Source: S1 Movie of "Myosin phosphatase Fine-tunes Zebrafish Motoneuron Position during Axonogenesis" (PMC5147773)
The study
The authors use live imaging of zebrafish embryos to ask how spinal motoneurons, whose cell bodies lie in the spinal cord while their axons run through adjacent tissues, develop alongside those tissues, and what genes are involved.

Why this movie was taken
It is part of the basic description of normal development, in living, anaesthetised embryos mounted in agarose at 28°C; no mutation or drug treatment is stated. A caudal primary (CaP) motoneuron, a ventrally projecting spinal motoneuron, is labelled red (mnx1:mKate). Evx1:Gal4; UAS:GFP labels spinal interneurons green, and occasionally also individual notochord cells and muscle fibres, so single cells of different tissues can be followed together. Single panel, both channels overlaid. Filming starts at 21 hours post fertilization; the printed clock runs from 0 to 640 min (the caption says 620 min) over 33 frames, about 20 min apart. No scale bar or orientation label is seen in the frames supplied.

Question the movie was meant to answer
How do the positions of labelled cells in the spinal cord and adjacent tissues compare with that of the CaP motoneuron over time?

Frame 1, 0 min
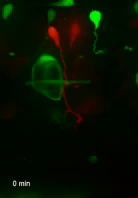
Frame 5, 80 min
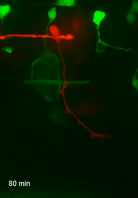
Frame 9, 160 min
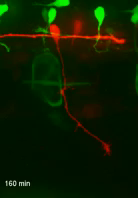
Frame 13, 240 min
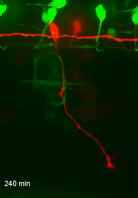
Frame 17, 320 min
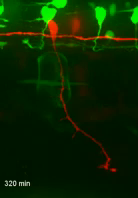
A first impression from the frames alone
Notochord sliding starts suddenly and then runs at a nearly constant relative rate. Seen: the gap between the notochord cell's trailing wall and CaP's axon is essentially unchanged until about 200-220 min. It then closes by roughly a sixth of a cell length per 80 min until the end, although the share carried by notochord movement and by CaP drift changes. Known: vacuolated-cell inflation in zebrafish proceeds along the axis and displaces neighbouring notochord cells. Inference: a sharp onset followed by a steady rate looks like release of a coupling, or arrival of an elongation front, more than a gradual ramp from this cell's own growth. The notes report onset and sliding but not this two-phase shape.

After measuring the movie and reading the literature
Notochord cell slides slowly, then faster, then slows
In one embryo, the single labelled notochord cell barely moves past the motor axon for about three hours, then slides tailward at a few micrometres per hour and later slows, close to the slow-then-fast course the authors already plot for six other cells.

The zebrafish notochord is a rod of cells that fill with fluid. A stiff sheath limits widening, so swelling lengthens the rod and pushes cells tailward past spinal cord and muscle. The movie follows one green notochord cell beside a red motor axon. The first reader proposed that it starts sliding suddenly, runs at a constant rate, and so reflects a release or a passing front.

What could not be tested comes first. There is one trackable cell and no other movie. A sweep needs several axial levels, and release needs a perturbation; neither is available. The cause therefore remains inferred.

What is seen: in 1 of 1 cell the wall closes on the axon at 0.64±0.28 px/h up to 200 min, 4.15±0.15 from 200 to 420 min and 2.93±0.12 afterwards. The bend also appears against the soma, and the spinal cord shows no jump. So the quiet start is real, and the later rate is not constant.

Whether the start is sudden is undecided. The trailing wall favours a turn-on spread over two to three hours, but the leading wall fits a step as well or slightly better, and three straight segments beat smooth curves for both walls from frame 4. The dim walls also advance in lumps at frames 13, 16, 22 and 28, probably from video compression, and simulations show that such lumps can hide the answer.

The source paper already plots the real part. Fig 1G shows velocity low at first and peaking between 210 and 630 min. In its table, 6 of 6 cells are slowest in the first bin; 4 of 6 peak in the second and 2 of 6 in the third. Those cells slide at 3.0-4.3 µm/h in the first bin, against about 0.3 here, and peak about twice as fast. I do not know why; axial level, stage and measurement all differ or may differ.

The likeliest cause, at about 65%, is summed inflation of cells in front. Ablation (PMC8327291) and a later model (PMC13615686) support this in general, and this cell widens only a few pixels while shifting about 28. Against it, the early rate is unexpectedly low, the model paper reports roughly linear notochord lengthening, and the one posterior neighbour seems to move first, although its edge is unreliable.

What remains is finer sampling of one cell in a known, already published slow-then-fast shift.

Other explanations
Arrival of an inflation front giving a true local onset: about 20%, and partly the same mechanism. For: low early slope and a bend at ~180-200 min. Against or missing: one cell cannot show a sweep. The one posterior neighbour (1 of 1) seems to move first (1.4-1.6 px/h against 0.7-1.0), opposite to a simple front-to-back order, but it is cut by the frame and changes shape.
Release of a coupling (sheath, matrix, adhesion): about 8%. For: step-like fit is not excluded. Against: the authors' six cells already slide in their first bin; no perturbation.
Growth of this cell alone: about 2%; both walls travel together.
Refocus, registration or compression making the whole bend: about 3%. Compression blurs timing but cannot make ~28 px of net shift.
Remaining ~2%: other causes.

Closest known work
PMC5147773 (source, opened): nearest. Same shift and slow-then-fast course in six other cells; differs in 210-min bins, a 22 hpf start and higher speeds.
PMC8327291 (opened in passages): notochord cells displaced tailward relative to somite and neural tube, more so anteriorly, with ablation evidence; no test of onset sharpness in the passages I read.
PMC13615686 (opened in passages): model with advancing vacuolation front and cumulative cell speed.
Left as new: only 20-min sampling of one cell, showing a lower early rate than the authors' mean and a bend near 180-200 min whose width is unresolved.

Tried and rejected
Refocus or registration as the cause of the bend: no matching cord jump, though out-of-focus red patches change around frames 8-13. Own-cell growth: width change too small. My first claim that a gradual onset fits at least as well as a step: narrowed after a check, because the leading wall disagrees. Front-to-back sweep from the posterior neighbour: edge unreliable, gone by frame 12. An internal bright line moves tailward before the walls; its identity is unknown, so it was not used.

